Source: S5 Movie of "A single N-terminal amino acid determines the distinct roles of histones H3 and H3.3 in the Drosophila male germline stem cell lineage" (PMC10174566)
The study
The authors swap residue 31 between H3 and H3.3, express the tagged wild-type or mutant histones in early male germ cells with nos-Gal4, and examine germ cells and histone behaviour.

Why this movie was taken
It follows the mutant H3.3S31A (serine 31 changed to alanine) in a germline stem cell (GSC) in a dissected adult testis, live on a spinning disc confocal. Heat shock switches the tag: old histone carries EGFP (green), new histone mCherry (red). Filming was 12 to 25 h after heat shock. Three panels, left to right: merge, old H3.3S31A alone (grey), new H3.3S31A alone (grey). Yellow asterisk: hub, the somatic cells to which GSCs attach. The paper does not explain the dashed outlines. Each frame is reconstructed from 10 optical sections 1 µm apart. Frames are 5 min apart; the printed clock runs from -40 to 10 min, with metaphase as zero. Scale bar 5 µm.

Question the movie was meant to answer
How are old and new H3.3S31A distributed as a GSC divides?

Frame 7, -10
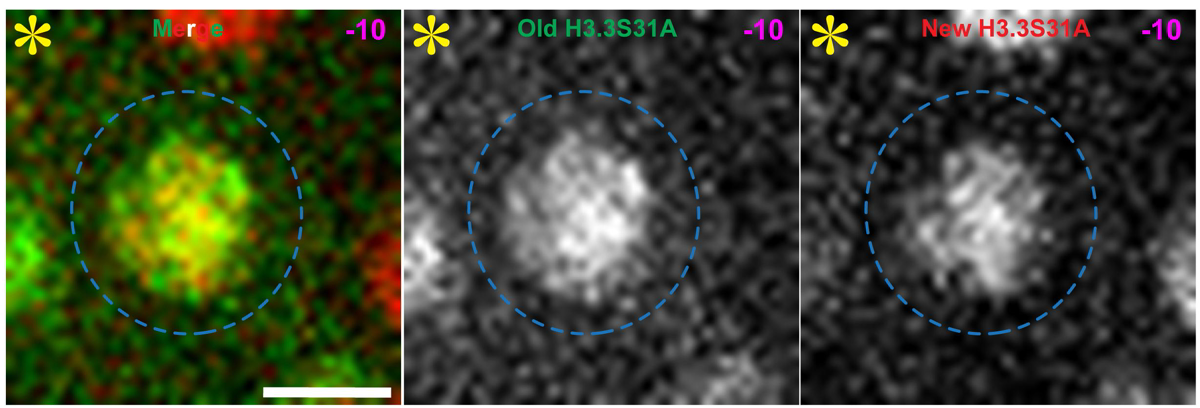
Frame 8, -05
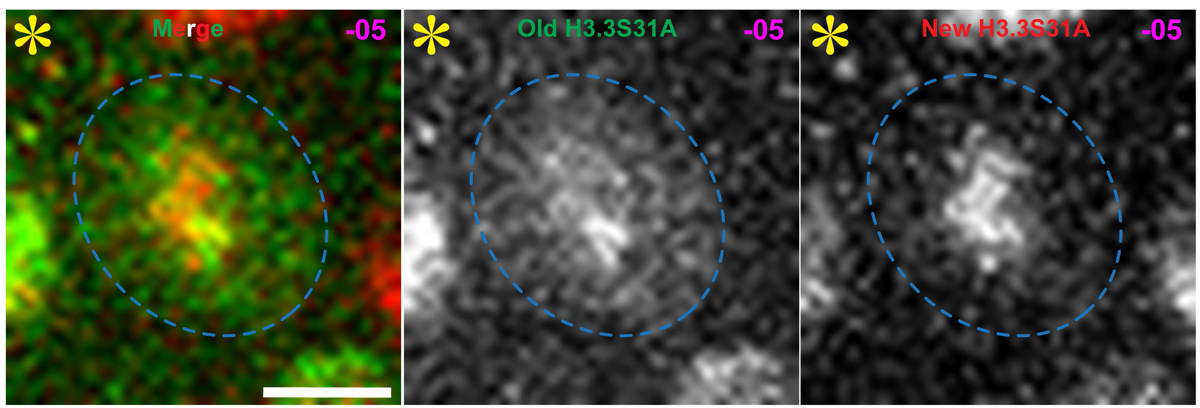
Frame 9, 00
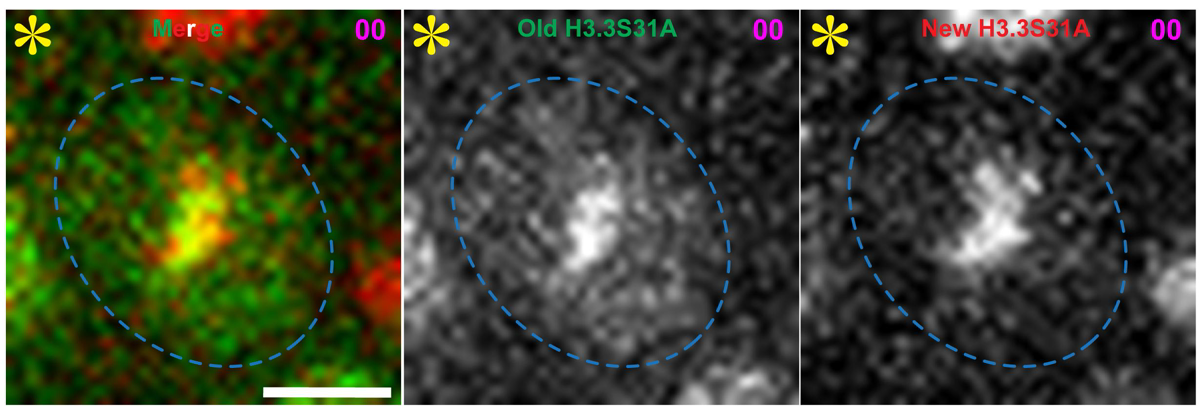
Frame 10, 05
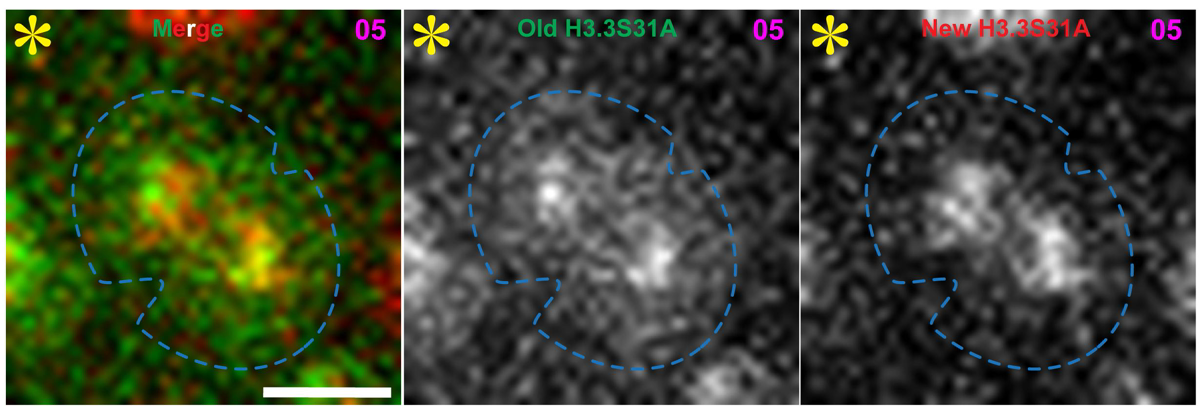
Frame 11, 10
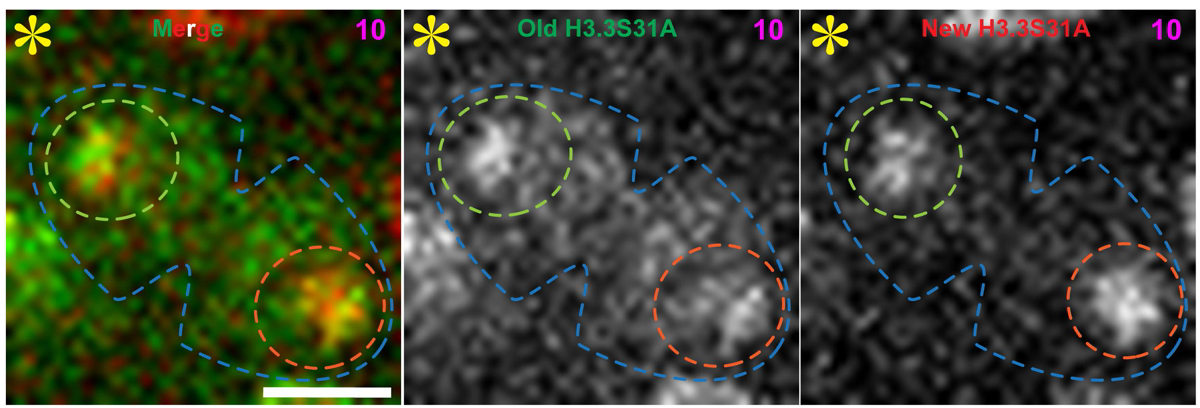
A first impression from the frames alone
Old H3.3S31A, not new, floods the cell at mitotic entry, so part of the 'old' histone may be chromatin-free or still being made. Seen: at -05 the EGFP-tagged histone becomes a haze through most of the outlined cell. The notes measure about a 60% fall in old signal on chromatin against about a third for new, with only about a 13% fall in the whole-cell total of each. Little matching mCherry haze appears, and the EGFP haze lasts to telophase. Known: old histone should mostly be in nucleosomes, and a free pool is usually expected of recently made histone. Inference: either old H3.3S31A is selectively evicted or held as a soluble, chaperone-bound nuclear pool that escapes when the envelope becomes leaky, or EGFP histone is still being made from an unswitched transgene copy or persisting mRNA. In the last case the 'old' label is not purely old. Either way, a free pool entering both daughters could mask true chromatin inheritance. According to the notes, the companion H3 movie has haze in the opposite tag, which argues against a simple difference in EGFP detection.

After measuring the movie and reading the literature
Green-tagged old histone spills out as division starts
As this stem cell begins to divide, part of its older, green-tagged histone leaves the chromosome area and fills the cell, and the normal version of the histone does the same in one other filmed cell, but whether the cause is the histone's age or its tag is not settled.

First, what is missing. No test here measures solubility, no H3.3 tag swap was filmed, and each movie is one cell. The cause is therefore inferred.

What is seen: in the S5 stem cell, EGFP-tagged old H3.3S31A away from the chromosomes doubles between -10 and -05 min (18.5 to 36 grey levels, s.e. about 2) and persists to telophase; mCherry-tagged new histone rises only weakly (9 to about 16). The old/new ratio on chromatin drops to 0.68 of its earlier value in one interval, while the whole-cell ratio stays at 0.94. Wild-type H3.3 does the same (0.71), with neighbouring nuclei at 0.94 and 0.89, although its haze is smaller and fades by the last frame. So the unequal release is in 2 of 2 H3.3-type cells, and the S31A change is not needed for it.

The simplest reading is a free nuclear pool that spreads when the envelope opens. In fly embryos, the loss of tagged H3.3 at envelope breakdown is already used to measure unbound histone (PMC12678481), so the kind of event is known. A hint from the paper itself agrees: washed, fixed cells keep under 1% of old S31A at 24 h, but live cells lose only 46% between 20 and 30 h. Those scales are not matched.

Why old more than new is open. The first reader used wild-type H3, where the new tag is hazy, to exclude an EGFP effect. That argument is unsafe: S1 and S2 captions name an mCherry-first construct, the S2 merge shows old in red and new in green, and the cleaner channel switches. On that reading EGFP is the released tag in 4 of 5 movies. But much speaks against a tag rule: H3A31S shows no unequal release (1.03); the S1 and S2 shifts also appear in whole-cell ratios and neighbouring nuclei; fixed wild-type H3, labelled with EGFP as old, shows the new histone as more diffuse; the lab reports similar condensation with swapped tags; and Methods list only EGFP-first stocks. Age, tag and continued EGFP production all remain possible.

The paper does not plot the haze. A reviewer asked about nucleoplasmic histone, and the answer rested on washing fixed cells, which live movies lack. The use of the finding is a caution: live telophase counts may include free histone. H3.3 constructs with both tag orders, filmed at matched times, with FRAP or pre-extraction, would decide it.

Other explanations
1. Tag effect (EGFP less chromatin-bound, or free mCherry degraded or unseen; about 35%). For: S1/S2 captions name H3-mCherry-EGFP; the S2 merge shows old in red and new in green (r = 0.98); the cleaner panel is 'new' in S1/S2 and 'old' in S3-S5. If so, the released tag is EGFP in 4 of 5 movies, and the first reader's argument from WT H3 is reversed. Against: S3 (EGFP-tagged old H3A31S, 1.03); failed controls in S1/S2 leave only S4 and S5 clean; text and Methods list GFP-first stocks only; in fixed WT H3, labelled EGFP-old/mCherry-new, it is the new histone that looks more diffuse (Fig 4A, S2A, S3A Figs); the lab reports that swapped tags give similar condensation results.
2. Age/type biology (about 40%): continuously driven new H3 cannot load outside S phase; for H3.3, leftover old stays free. For: those fixed images and that swap. Against: S3 shows no free new H3A31S (weak mCherry could hide it); old histone being the freer one in H3.3 is not predicted simply.
3. EGFP still made from persisting mRNA/protein (about 25%). For: authors' caution, 12-25 h window. Against: no direct test. An unswitched second copy is less likely with one transgene per cross (inference).
4. Active eviction specific to S31A (about 5%): WT H3.3 behaves the same.
5. Background, focus, bleaching or display (about 5% for S5): outside background steady (31-37) and total conserved. Not excluded for the S1/S2 ratios.

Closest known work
Nearest: PMC12678481 (opened, passages). Drosophila embryos: loss of H3.3-Dendra2 at nuclear envelope breakdown is used as the measure of unbound nuclear H3.3 (about 70% in NC11, 30% in NC13), and H3.3S31A behaves like H3.3 for mitotic chromatin levels. Same phenomenon and reading. Left as new: live adult male germline cells, and unequal release of the two tags of one switch.
PMC9134767 (opened, passages): male GSC; acknowledges free histones and clears them in fixed cells; mCherry-first H3 line; tag swap gives similar condensation. Unequal release not found in passages read.
PMC9640340 (opened, passages): both tag orders exist.
PMC10317187 (opened, passages): perdurance as a limit of tag switching.
PMC12993947 (opened): asymmetry debate; no free-pool argument. PMC12595462 could not be opened.
PMC9076889 (abstract only): stable H3.3 inheritance in mitosis.

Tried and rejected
S31A-specific eviction: rejected on n = 1 against n = 1 (0.68 vs 0.71). 'No new haze': rejected, weak rise. 'Haze always follows EGFP': weakened after checking; S3 is against it, S1/S2 fail the neighbour and whole-cell controls, fixed WT H3 images point to age. S1 new whole-cell total falls about 45%, which simple spreading does not explain. S3 totals jump in the last frame as the outline grows, so not used. WT H3.3 haze is smaller and fades by the last frame (17.6 -> 27.9, 24.5, 20.5, 11.4). Side note: S4 frames 3 and 5 (-30, -20) are the same image (r = 0.996), before the step.

